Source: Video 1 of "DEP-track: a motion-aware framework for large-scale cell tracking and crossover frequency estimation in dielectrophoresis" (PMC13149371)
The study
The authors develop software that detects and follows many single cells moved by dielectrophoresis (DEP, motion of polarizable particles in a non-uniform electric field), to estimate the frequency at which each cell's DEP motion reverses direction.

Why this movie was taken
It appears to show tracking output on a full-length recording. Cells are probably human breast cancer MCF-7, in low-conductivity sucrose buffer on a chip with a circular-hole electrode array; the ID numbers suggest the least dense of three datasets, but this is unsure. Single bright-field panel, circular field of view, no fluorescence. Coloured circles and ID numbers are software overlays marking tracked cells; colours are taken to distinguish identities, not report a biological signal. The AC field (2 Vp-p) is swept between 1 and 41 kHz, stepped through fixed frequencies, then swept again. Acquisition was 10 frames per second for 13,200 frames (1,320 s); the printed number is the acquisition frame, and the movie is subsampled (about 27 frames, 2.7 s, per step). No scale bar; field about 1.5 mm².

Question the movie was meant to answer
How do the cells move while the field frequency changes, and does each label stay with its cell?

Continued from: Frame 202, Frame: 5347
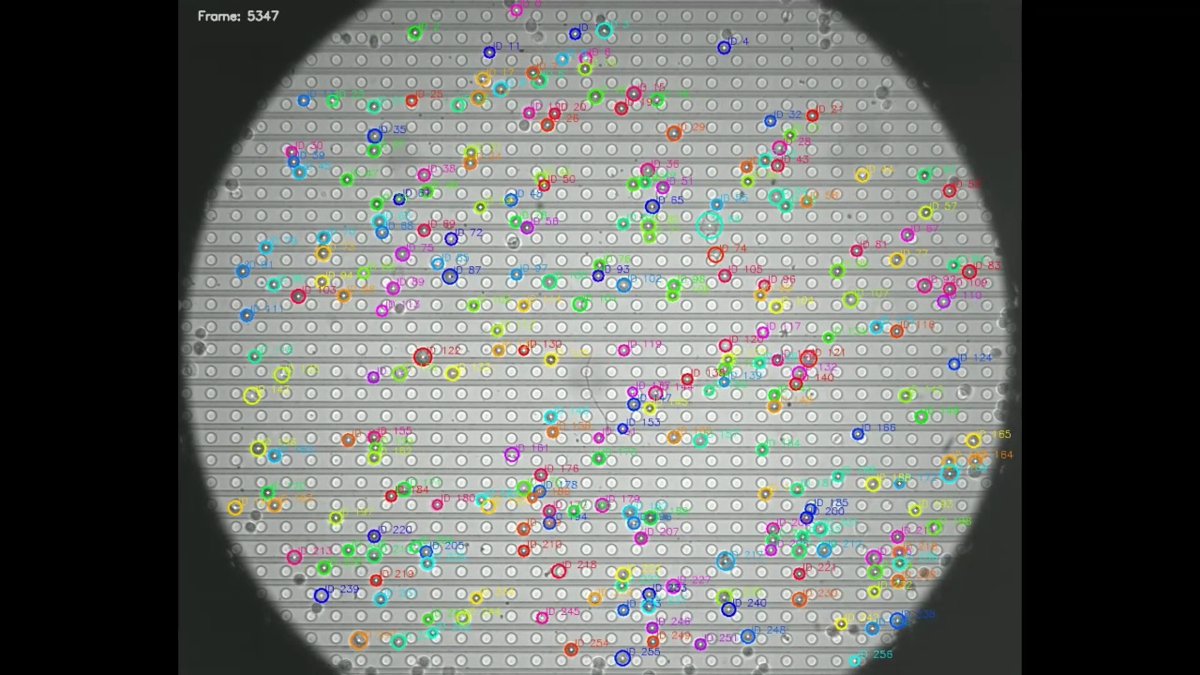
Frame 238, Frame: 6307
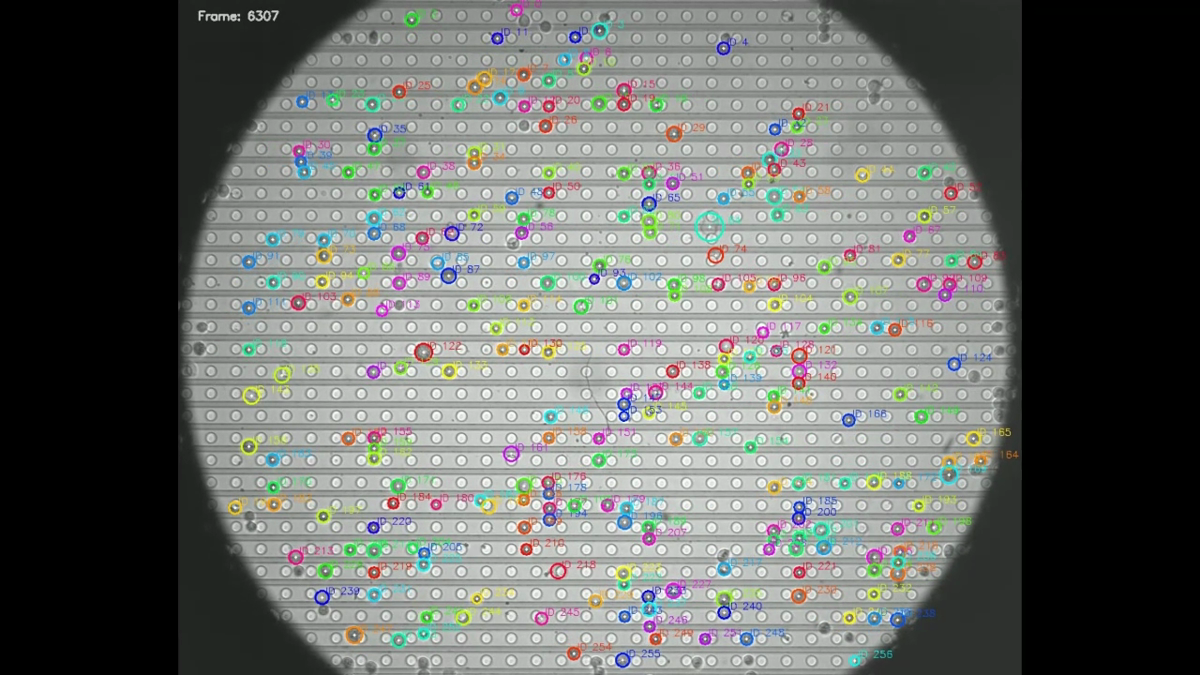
Many cells are pulled again into columns midway between holes after a pause in which nothing drove them. Their outward drift stops by about Frame 5454, short of midway for many, and for about 59 s they barely move. From about Frame 6040 they close most of the remaining distance within 10 s. ID 21 moves one way and ID 32 and ID 96 the other, each into its nearest column, so local field gradients rather than flow drive them. Because cells stop and restart together, a field switched off and on again explains the pause better than a lingering near crossover, where cells with different membranes should keep drifting either way. The pause and sharp recapture repeat the sequence seen before the last snap.

ID 121, ID 132 and ID 140 straighten again, as do ID 185 and ID 200, consistent with trapping plus dipole attraction once the field acts. ID 166 keeps creeping. ID 161, ID 124 and ID 218 stay fixed. ID 217's ring shrinks back to one cell, leaving its dark neighbour unlabelled, which supports a temporary merge.

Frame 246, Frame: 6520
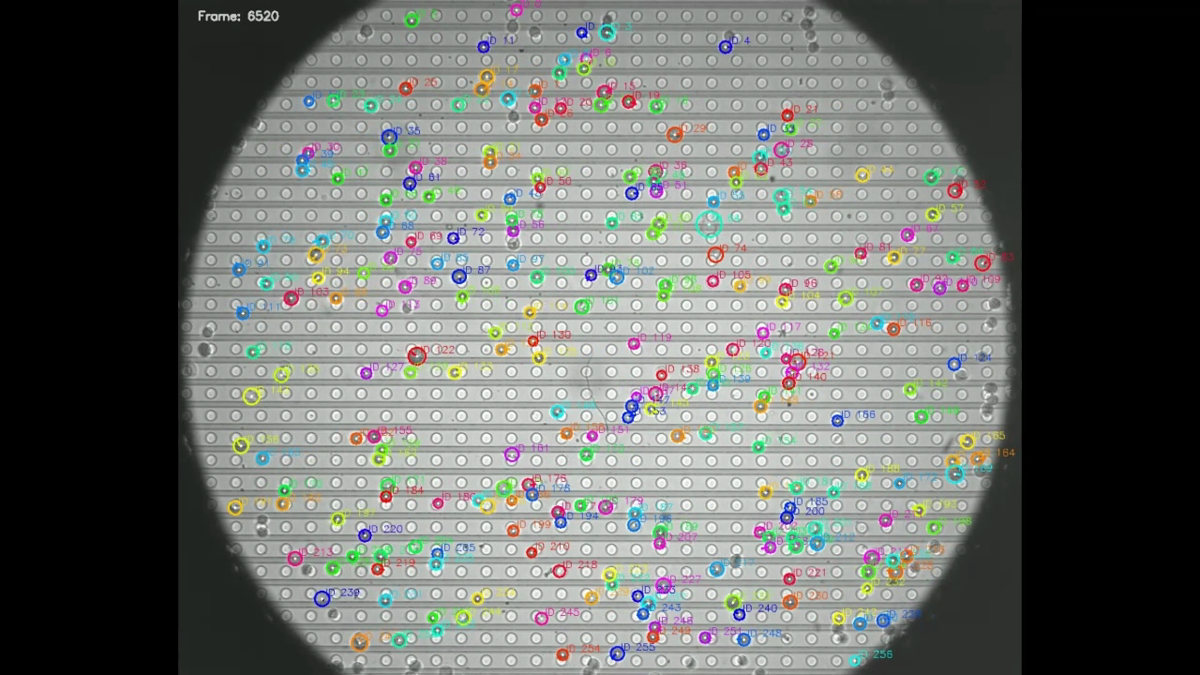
Most cells abruptly reverse their DEP response again. Within 2.7 s (by Frame 6334) they leave the midway sites and snap about half a spacing into the hole columns. ID 75 and ID 89 again part in opposite directions, but each goes the opposite way from its last fast crossing. A cell balanced midway between two holes can evidently fall either way, so small offsets or neighbours choose its direction. The frequency probably jumped well past most crossovers, giving a strong force at once. The cells then hold for about 13 s, and only in the last 2.7 s do they begin to loosen: ID 25 and ID 38 drift apart from one column, while the ID 121–140 and ID 185–200 stacks tilt or spread. This suggests the attraction to the holes has just been switched to a weak repulsion.

ID 61 arrives promptly this time, which weakens the idea of an intrinsically higher crossover and favours position or crowding. ID 87 follows within seconds, while ID 72 only creeps. ID 161, ID 124 and ID 218 remain fixed. ID 113's label also stays put while its unlabelled grey neighbour moves, supporting the earlier tracking loss.

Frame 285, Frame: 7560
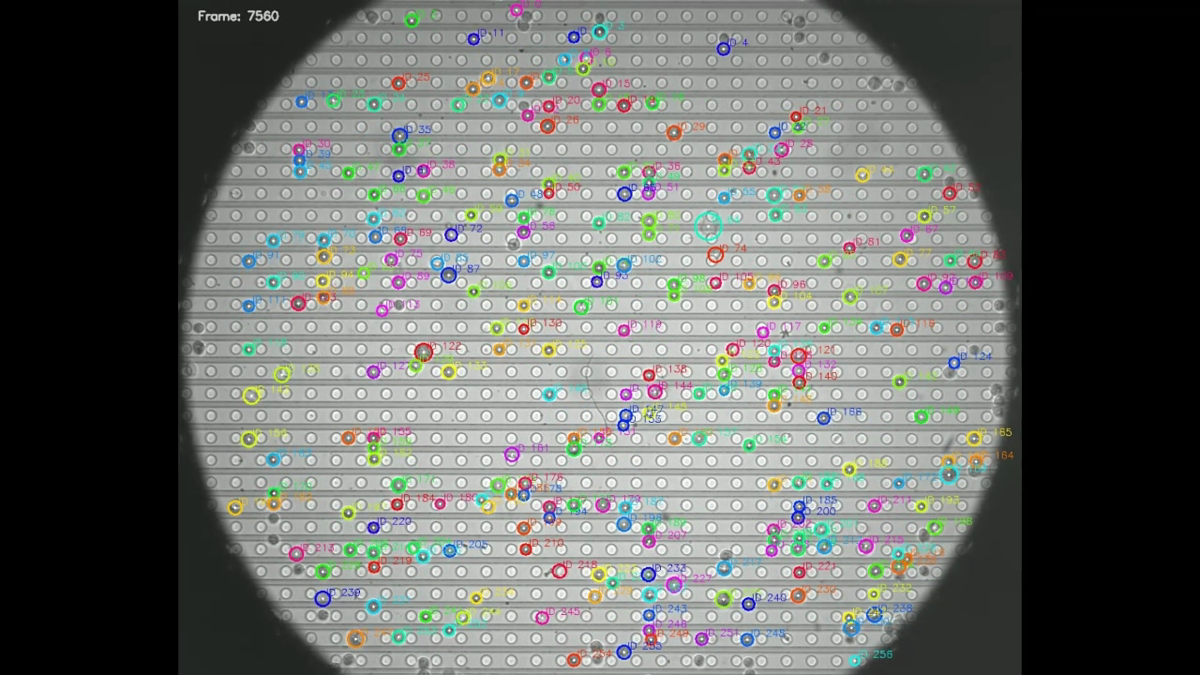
Most cells reverse their DEP response again, leaving the hole columns for sites midway between holes. Cells such as ID 35, ID 50, ID 56 and ID 130 complete most of this by Frame 6707, within 19 s. ID 35 and ID 61 converge on one column from opposite sides, so local gradients, not flow, still guide them. From about Frame 6760 everything is still for about 59 s.

The trap then returns. Just after Frame 7347 cells tighten onto the midpoints, and a smaller group left stranded moves in: ID 138 and ID 166 cross within about 11 s, while ID 21 only approaches by Frame 7560. They are therefore mobile; most likely the weak repulsion ended before they had moved far enough, and a returning field finished the job. ID 166 is late again, which could reflect its membrane or its location. ID 75 and ID 48 remain near holes while neighbouring cells leave, even though ID 75 snapped across quickly before.

ID 121, ID 132 and ID 140 restack straight, as do ID 185 and ID 200, again fitting trapping plus dipole attraction. ID 161, ID 124 and ID 218 stay fixed.

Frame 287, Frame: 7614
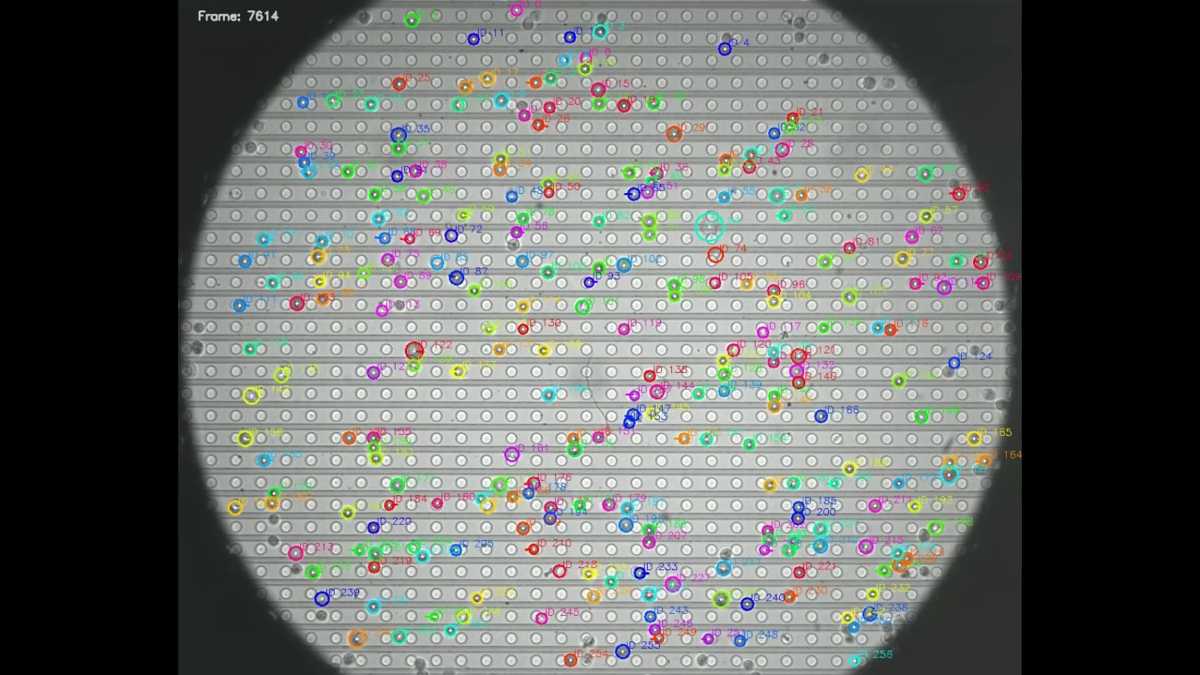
Many cells begin another DEP reversal, leaving sites midway between holes, but the response is still partial. They hold through Frame 7587, then within 2.7 s some move most of the way toward neighbouring holes. ID 87 and ID 93 move in opposite directions, as do ID 248 and ID 251 within one row, so local gradients drive them rather than flow. The sudden onset suggests a frequency step that changed how well the membranes shield the cytoplasm.

ID 119, ID 130 and ID 220 hardly move. Different crossovers could explain this, but a cell centred between two holes may feel nearly balanced opposing pulls, so a late start need not mean a different membrane. Large ID 122 now starts among the early movers, which argues against size alone making it slow.

The stack around ID 30 and ID 39 fans out, while ID 147 and ID 153 travel together and the ID 121–140 and ID 185–200 stacks persist. ID 161, ID 124 and ID 218 remain fixed.

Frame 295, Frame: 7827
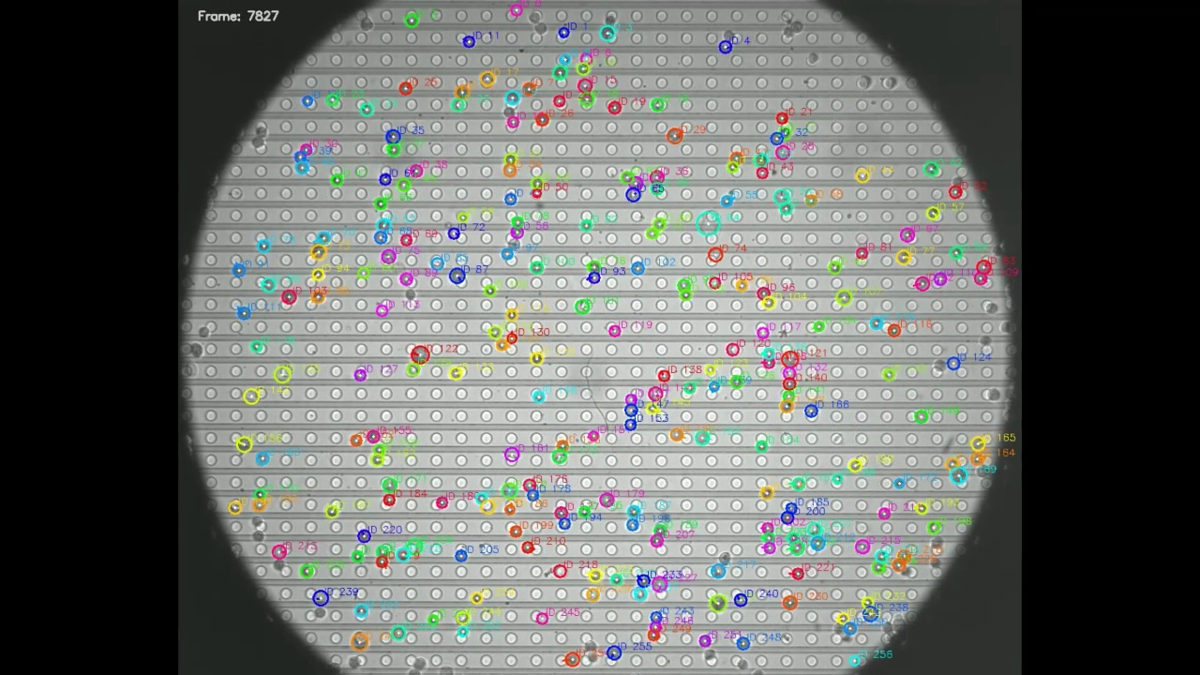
The cells complete the reversal within seconds, sit at holes for about 13 s, then begin to let go. By Frame 7640 ID 119 and ID 130 have caught up, and ID 220 by Frame 7667, so they lagged by only seconds, and columns straighten along the holes. Little changes until Frame 7800. In the next 2.7 s ID 35 and ID 97 drift in opposite directions and ID 185 and ID 200 tilt, so attraction to the holes has ended. Large ID 122 is again among the early movers.

Such abrupt arrivals have now come about every 130 s (near Frames 3747, 5027, 6334 and 7614), each followed by a short hold and release. This regularity fits a repeating programme acting on reversible membrane polarization. Sharp arrivals and sharp releases look like jumps between fixed frequencies; the first crossing, near Frame 1550, was spread over many seconds, more like a continuous sweep. If so, the membranes shield the cytoplasm in the midway phase and let current through in the hole phase, though without a frequency readout this is a guess. ID 161, ID 124 and ID 218 remain fixed.

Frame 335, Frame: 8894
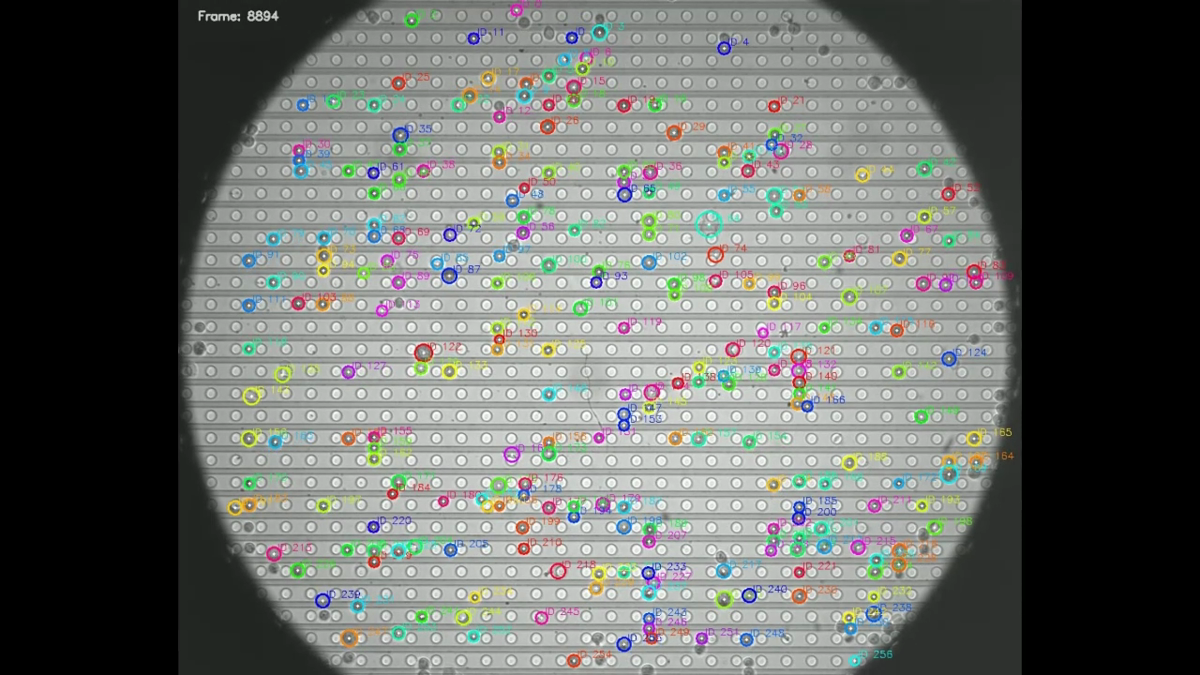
Most cells finish leaving the holes for midway sites, then pause and are recaptured there. By Frame 8014, within 19 s, ID 35 and ID 97 have settled into columns on opposite sides, ID 21 has joined a midway column, and the ID 121–140 and ID 185–200 stacks have straightened. After about Frame 8067 little changes for roughly 59 s. Just after Frame 8654 cells tighten together and a late group moves: ID 50 crosses into a midway column by Frame 8707, while ID 12 moves more slowly and finishes by Frame 8894.

This second wave falls at the same point as in the previous cycles, about 59 s after motion stops. The field has probably been switched back on, restoring a force on cells caught in weak gradients. ID 21, late before, is on time now, and ID 50, early last time, is late, so delay depends at least partly on starting position rather than only on membrane properties. ID 75 and ID 48 again linger near holes.

ID 124 moves for the first time, shifting onto a midway column, so it was held to the surface for a while rather than unresponsive; ID 161 and ID 218 barely move.

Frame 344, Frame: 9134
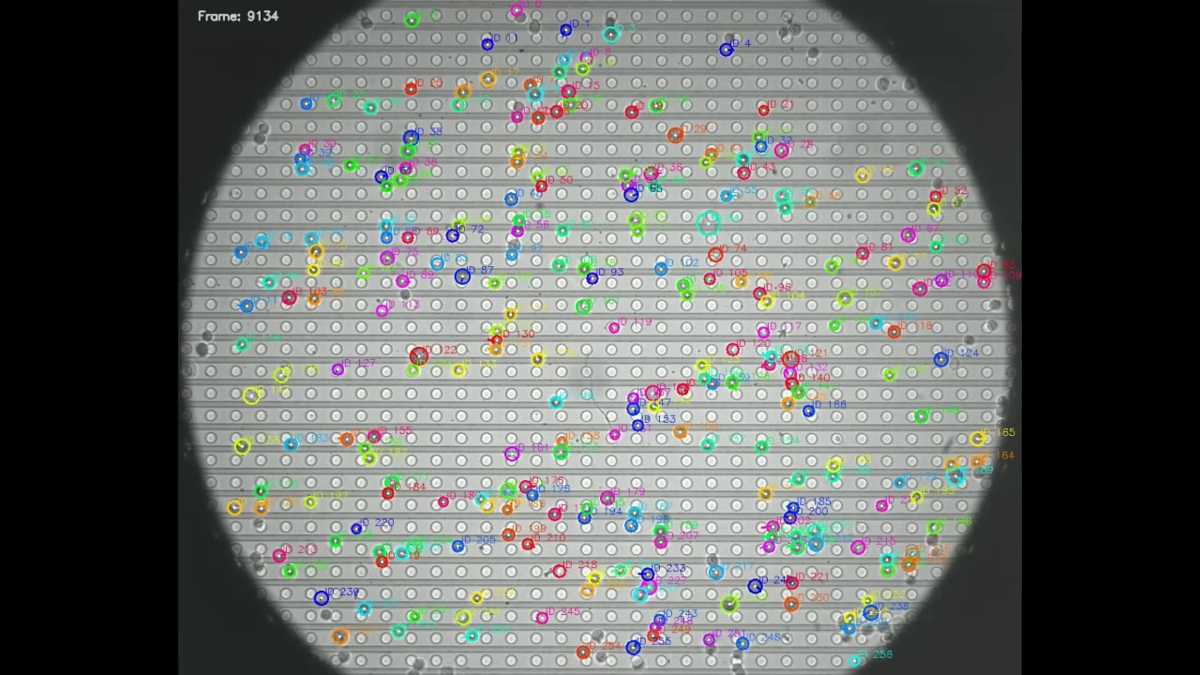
The cells snap back onto the holes on schedule, hold for about 13 s, then begin to let go. By Frame 8947, within 5.3 s, most leave midway sites, ID 25 moving one way and ID 127 the other, as local gradients dictate. Arrival again comes about 130 s after the last, as a repeating programme predicts, so the membranes' polarization response is still reversible after many cycles. Little changes until Frame 9107; in the next 2.7 s, ID 12 and ID 89 drift in opposite directions and large ID 122 starts to move off, so attraction to the holes has ended.

ID 12 and ID 50, late in the preceding slow phase, snap promptly. Their earlier delay therefore more likely reflected weak local force than an inability to polarize. ID 72 only creeps while ID 87 arrives quickly, as before; ID 72 sits about midway between holes, where opposing pulls may nearly balance.

ID 124 clearly moves with the others, confirming that it responds, and a faint outline remains on the surface where it sat, which suggests it had been stuck there. ID 161 and ID 218 stay fixed.

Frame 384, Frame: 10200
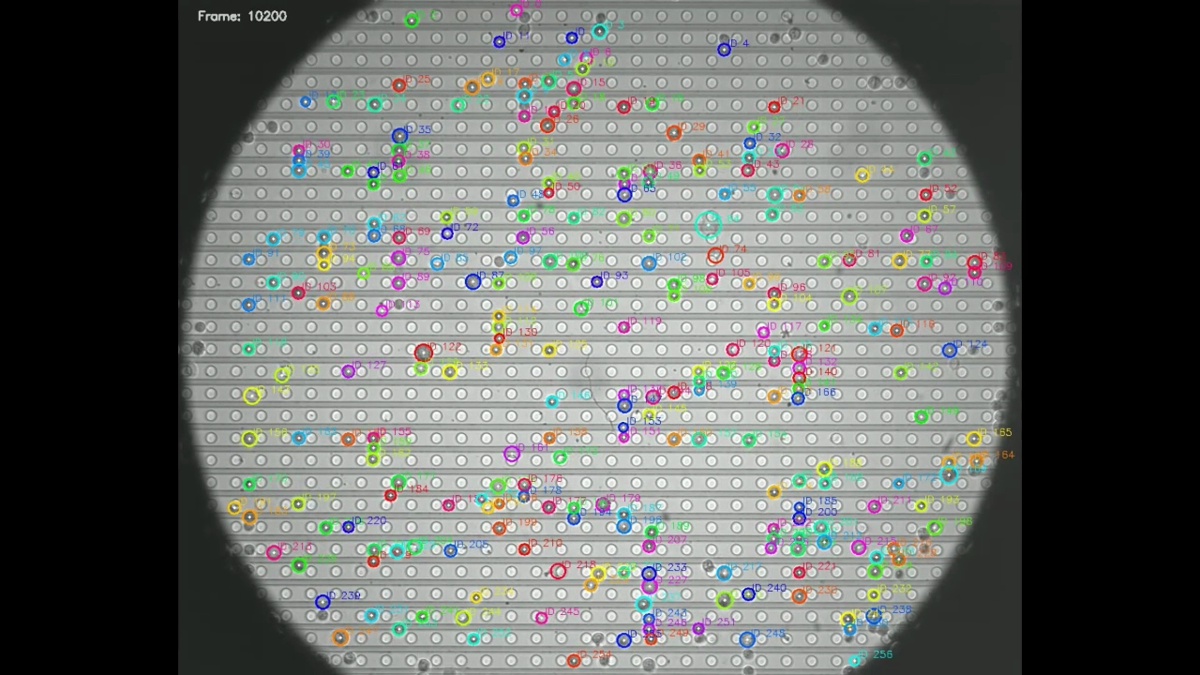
The cells leave the holes again for sites midway between them, pause, and are recaptured as in the last cycle. By Frame 9320 most have moved, ID 103 and ID 220 in opposite directions, and the ID 121–140 and ID 185–200 stacks straighten. After about Frame 9374 almost nothing moves for 59 s. Just after Frame 9960 cells tighten together and a late group follows: by Frame 10014, ID 75 and ID 127 complete most of their remaining distance. This comes about 130 s after the previous second wave, so it is part of the programme; most likely the field comes back on and lets cells in weak gradients overcome drag.

ID 75, which lingered near holes in earlier cycles, now reaches ID 89's column, so it was marginally driven rather than blocked; ID 48 still lingers at one hole. ID 166, previously late, joins the ID 121–140 stack in the first phase, so its earlier delay probably reflected position or neighbours more than its membrane. ID 161 and ID 218 stay fixed; with no visible cell body inside their rings, they are better read as false detections than as stuck cells.

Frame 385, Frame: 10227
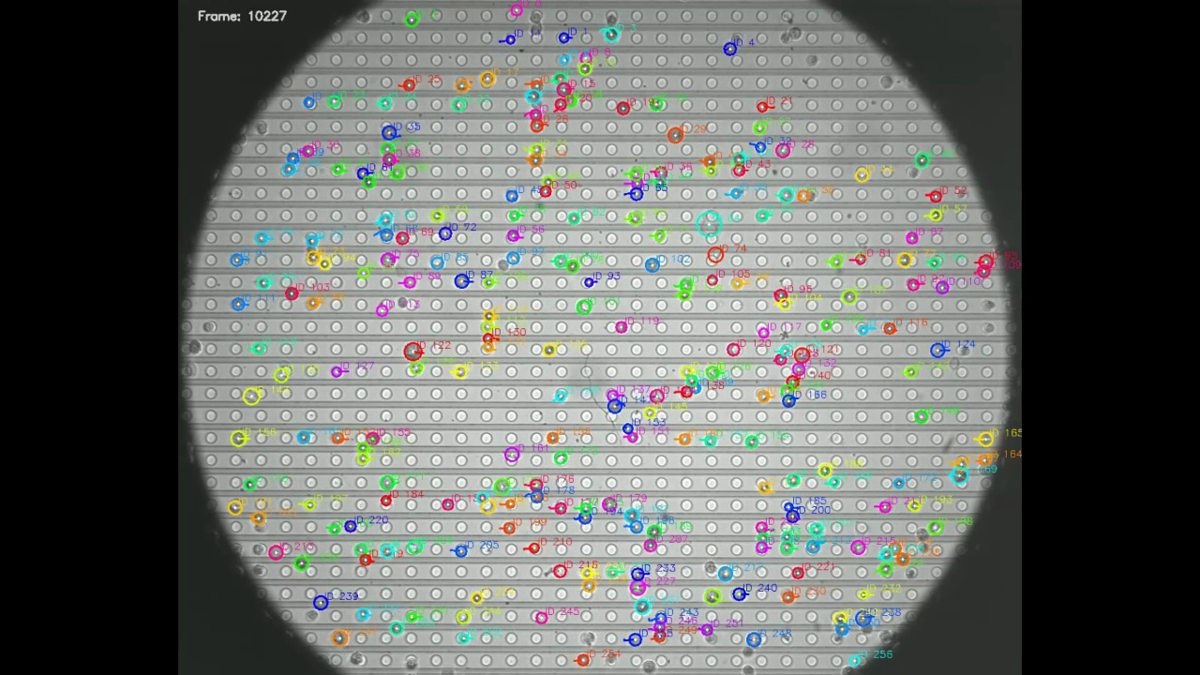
Most cells reverse their DEP response on schedule, leaving midway sites and reaching or nearly reaching holes within 2.7 s. ID 75 and ID 35 move one way and ID 89 and ID 25 the other, so local gradients rather than flow steer them. The onset again comes about 130 s after the last, as expected if a repeating frequency step resets how well the membranes shield the cytoplasm.

ID 119 and ID 220 hardly move, as in an earlier cycle, but ID 130, which lagged with them then, goes promptly. A midway site that turns repelling is probably an unstable balance point, so small offsets can set a cell's delay and direction as much as its membrane does. The ID 121–166 stack fits this: ID 166 reaches one hole column, ID 132 stays near midway, and ID 121 edges the opposite way, so these cells were not firmly adhered.

ID 58's cell is bright-centred before the snap and evenly grey at the hole 2.7 s later, leaving its label short of the hole. This repeats what happened to ID 113's cell and could mean sudden membrane damage. ID 161 and ID 218 remain essentially fixed.

